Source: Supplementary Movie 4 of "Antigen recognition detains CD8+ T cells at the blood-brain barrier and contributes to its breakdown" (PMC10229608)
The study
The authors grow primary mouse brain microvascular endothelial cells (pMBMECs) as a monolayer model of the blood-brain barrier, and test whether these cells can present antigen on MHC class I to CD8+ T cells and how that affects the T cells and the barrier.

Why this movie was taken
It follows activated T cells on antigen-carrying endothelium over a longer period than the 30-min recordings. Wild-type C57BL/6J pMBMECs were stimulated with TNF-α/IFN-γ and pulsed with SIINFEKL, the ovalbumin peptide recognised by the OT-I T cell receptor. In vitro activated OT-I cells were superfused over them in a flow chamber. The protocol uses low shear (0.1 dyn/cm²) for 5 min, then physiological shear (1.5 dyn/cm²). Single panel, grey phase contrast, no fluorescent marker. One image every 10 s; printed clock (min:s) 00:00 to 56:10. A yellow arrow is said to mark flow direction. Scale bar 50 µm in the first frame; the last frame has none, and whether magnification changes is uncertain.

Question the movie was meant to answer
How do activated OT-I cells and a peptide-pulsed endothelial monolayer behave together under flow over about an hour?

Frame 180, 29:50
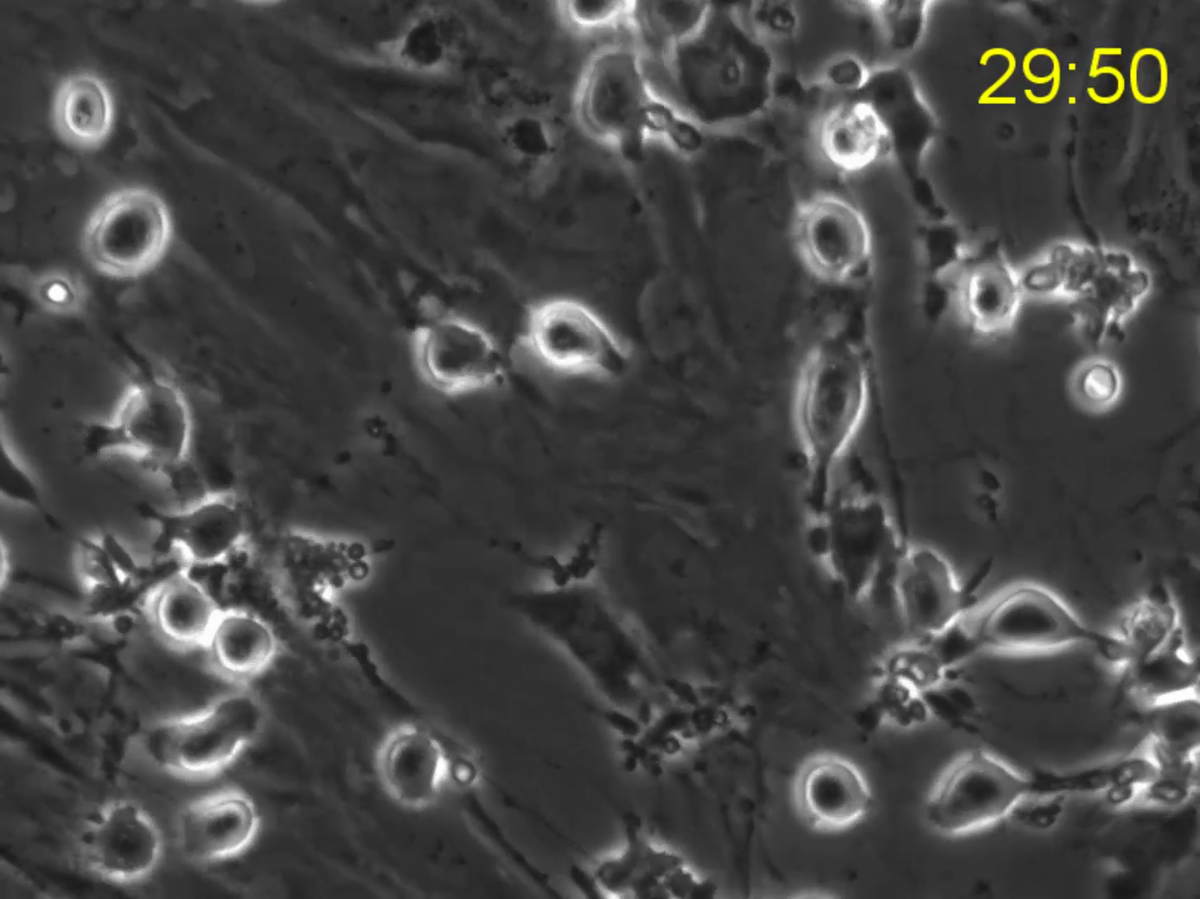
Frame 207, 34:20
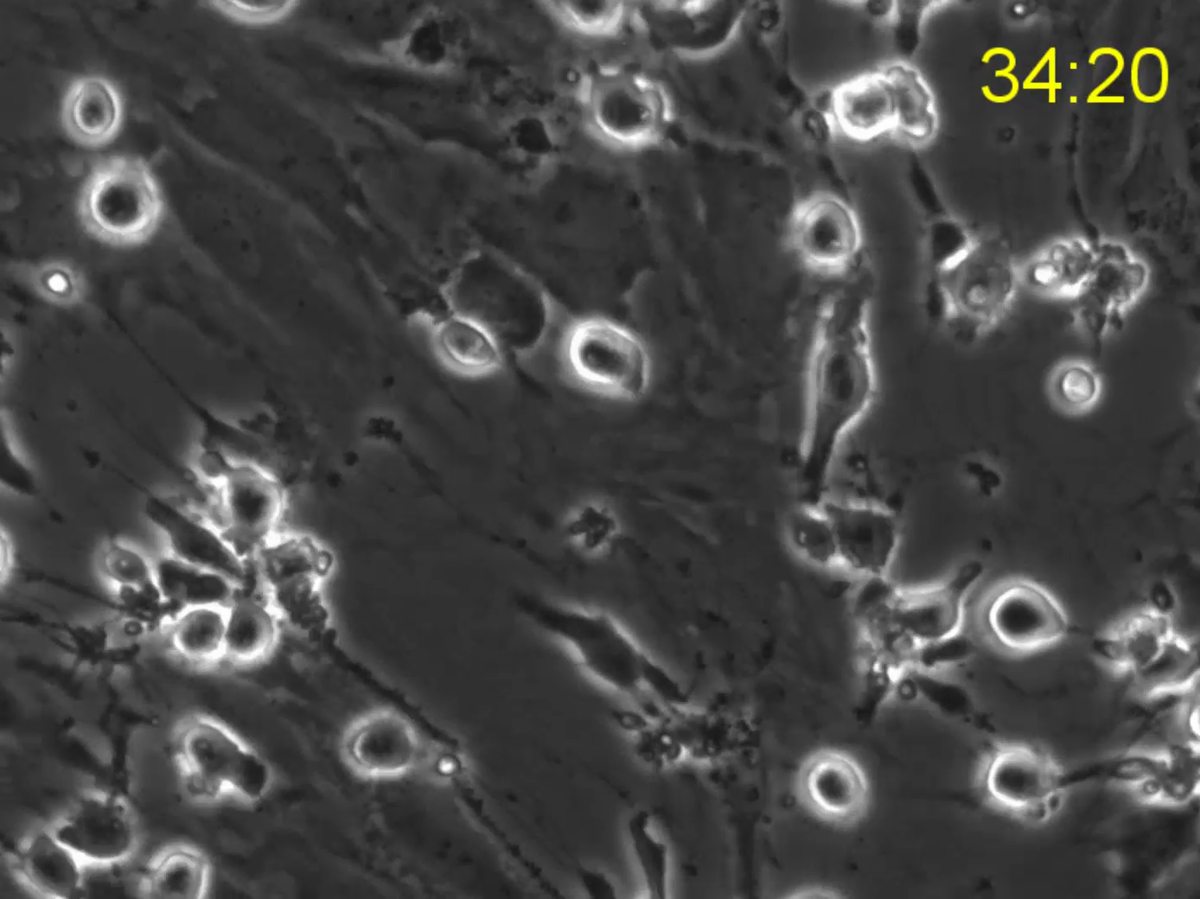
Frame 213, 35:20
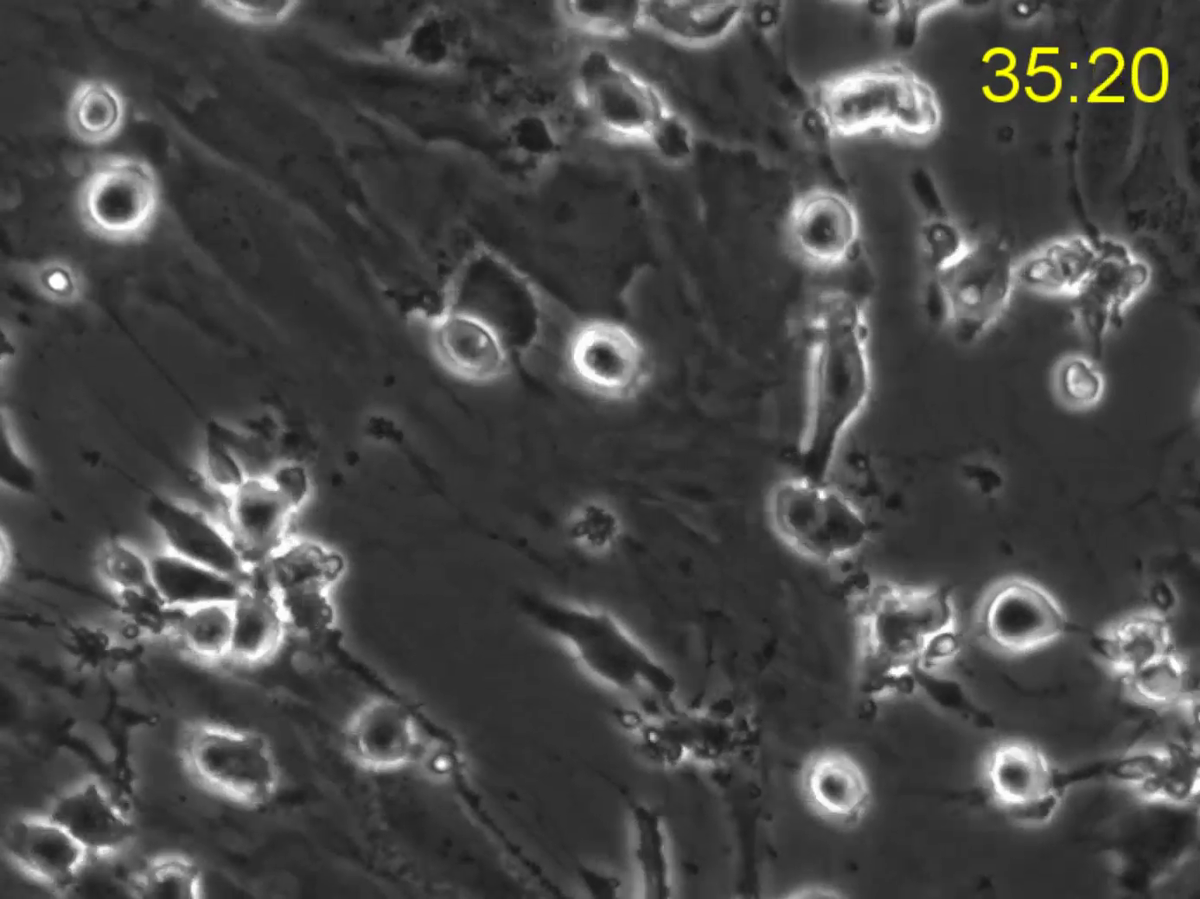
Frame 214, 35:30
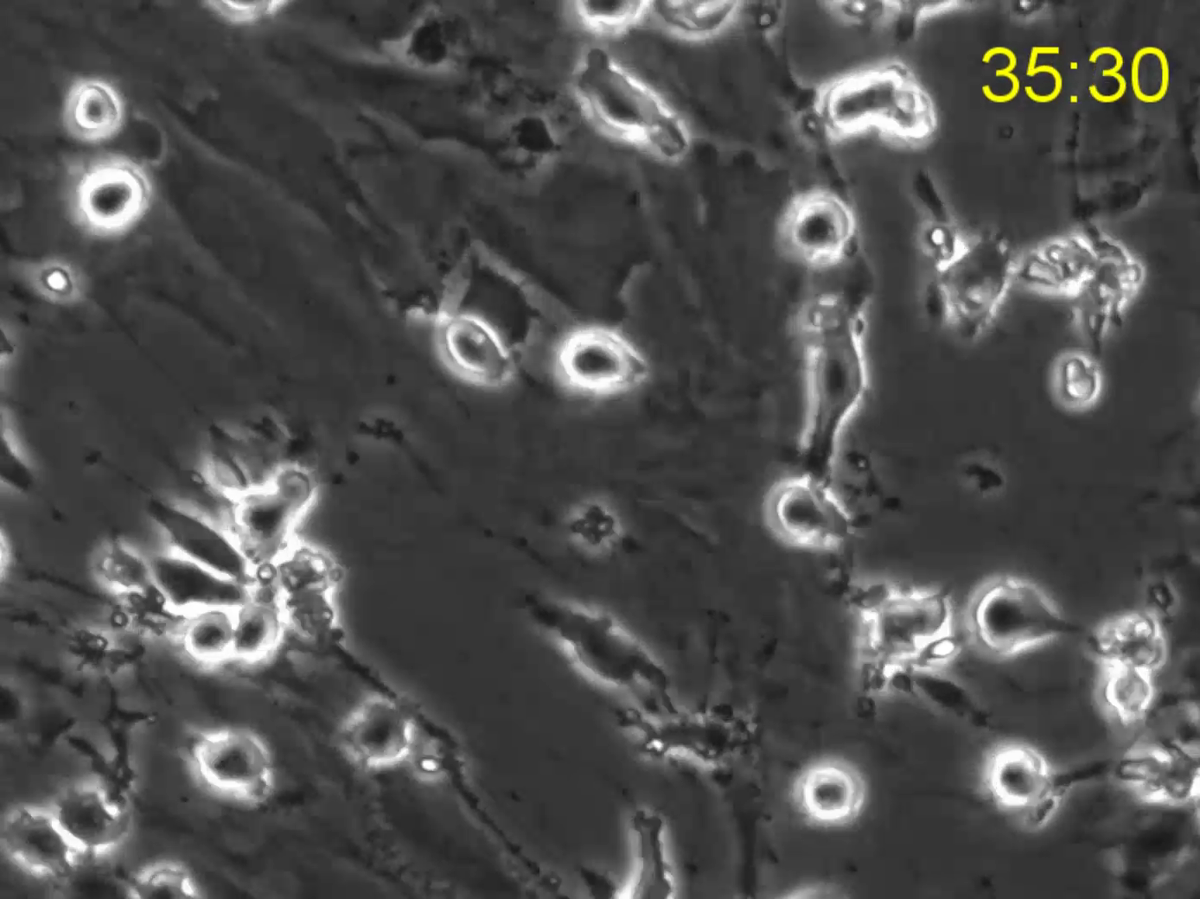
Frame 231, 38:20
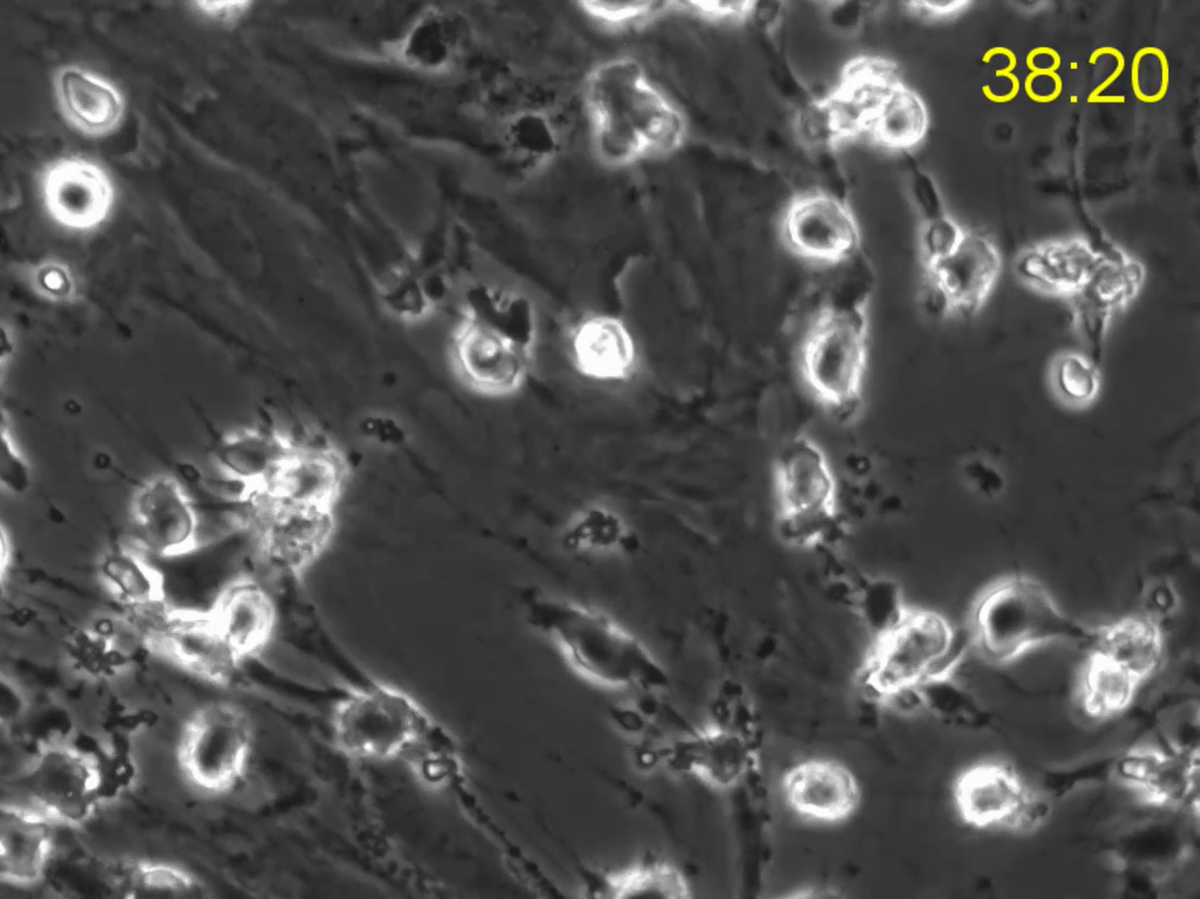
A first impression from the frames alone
One presumed T cell alternates between a crisp ring and a dark or granular body, then disappears beside a spreading film. Frames: the cell is bright-rimmed at 25:10, dark and flat by 28:40, compact and bright-rimmed at 35:30, granular from 36:40 to 48:00, and a clean ring at 49:50. The ring then shrinks steadily until it is gone at 56:10, while a dark, ridged film appears beside it on a surviving strip. Known: loss of the bright halo with growth of a dark flat part is the usual phase-contrast sign of a cell moving under endothelium. Inference: the cell may make repeated, reversible attempts to get under a failing sheet before one succeeds. This would mean crossing and barrier destruction happen side by side. The 35:30 image follows a probable pause, and cell identity across the granular phase is the weak point.

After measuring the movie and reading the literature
A T cell goes under, resurfaces, dips again
In one movie, one killer T cell on a dying sheet of brain-vessel cells seems to slip mostly under the sheet, reappear about six minutes later (by climbing back or by being uncovered), and later start to sink again.

The claim rests on 1 cell in 1 movie. The decisive tests, labelled T cells with z-stacks, cannot be run on this grey phase-contrast recording, and the other movies neither support nor exclude it.

An activated OT-I T cell sat beside a neighbour on a strip of peptide-pulsed endothelium at the edge of a growing bare area. From frame 152 to 168 its bright ring shrank and a dark flat body grew next to it: bright pixels fell from 3044 to 801 and dark pixels rose from 48 to 653. This is the usual look of a T cell passing under endothelium (established knowledge), but the position is inferred. The dark count then varies (7 at frame 172), so the images carry more weight than the count.

The cell then came back. A dark spot had stayed where the ring disappeared; at frames 200-206 it swelled into a haloed bleb and by 207-213 the dark body had joined it. The movie jumps at frames 110, 214, 219, 322 and 337, but not between 152 and 213. So the return started before the pause the first reader worried about, but was complete only after it (1602 bright pixels at 212, 2918 at 216).

The 'granular phase' (219-298) is a bright, lumpy cell at the strip edge, not a second dark phase. It rounds at 300 and shrinks again: from 302 to 320, without a jump, ring area fell from 6058 to 4217 and the neighbouring dark film grew from 1503 to 2510. Later the film shrinks too, and the ring vanishes only after the last jump. The record supports two dips with one return, not repeated attempts that end in success.

Climbing back and being uncovered cannot be separated. The bleb at the old entry spot favours climbing. Retracting endothelium and a second cell that regained its ring as endothelium pulled away, across jumps, favour uncovering. In Movie 3 the tracked pattern also appears without antigen, so antigen dependence has no support; Movies 5 and 6 gave no secure case.

The source paper names probing underneath and partial diapedesis, while Figs 4 and 5 merge outcomes into with or without diapedesis; I found no return and re-entry in the passages read. The nearest opened paper counted T cells pulling pseudopods back from beneath endothelium in 11 of 40. What is left as new is small: most of one cell's body, and a second dip.

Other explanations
1) Passive uncovering, about 0.45 for the return: the endothelium above dies or pulls back. For: bare area beside the cell and bright strands at f174-190; at the second cell both recoveries accompany endothelial retraction. Against: the first sign of return is a bleb on the intact side, at the old entry spot. Can act together with withdrawal.
2) Spreading on top, never beneath, about 0.2: flat cells also lose their halo, as Movie 3 crawling cells do. Against: a small ring and a dark body coexist side by side at f154-162 and f322-336.
3) Different cells or debris, about 0.1-0.15: against this, one object in the two-frame and five-frame sheets; the f214 jump leaves neighbours in place.
4) Final film is contracting endothelium and the ring a dying or detaching T cell, about 0.3: the f322 and f337 jumps and the late film fall allow it; reciprocal change at f302-320 argues against it.
5) Focus or brightness change, under 0.05: other cells keep bright rings; no jump at f152-213 or f302-320.

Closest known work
Nearest opened: PMC5810271 (matched passages). T cells in the middle of crossing pulled pseudopods from under the endothelium back to the upper surface in 11 of 40; the introduction says long stays beneath may raise reverse transmigration. Same: reversible passage, flat shape beneath. Left as new: only that this may happen to most of the body of 1 cytotoxic T cell on a dying antigen-presenting sheet, followed by a second dip.
PMC10229608 (source, opened): partial diapedesis and probing underneath are categories.
PMC8121105 (opened at matched passages): same pMBMEC flow assay; cites protrusions extended into and retracted from brain endothelium; no return found in the passages read.
PMC4504024 (search summary only): neutrophil abluminal-to-luminal migration in vivo.
PMC5431648 (search summary only): T cells cross blood endothelium in both directions, as populations.

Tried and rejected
Tests the claim needs and could not be given: labelled T cells with z-stacks at halo loss (no data in this movie); a survey of all cells for a rate (not done, calls used up); a no-antigen comparison at matching resolution (Movie 3 tried, not informative). Zoom estimate: SIFT not available, template scales inconsistent. Strict tracking in Movie 3 found 2 halo losses in all panels against the high diapedesis in Fig 4B, so its null does not count; the looser one gave the pattern in controls too. Movie 6 candidates viewed and discarded. Focus change and repeated frames rejected. Search for the laboratory's CD8 crossing paper did not find it.

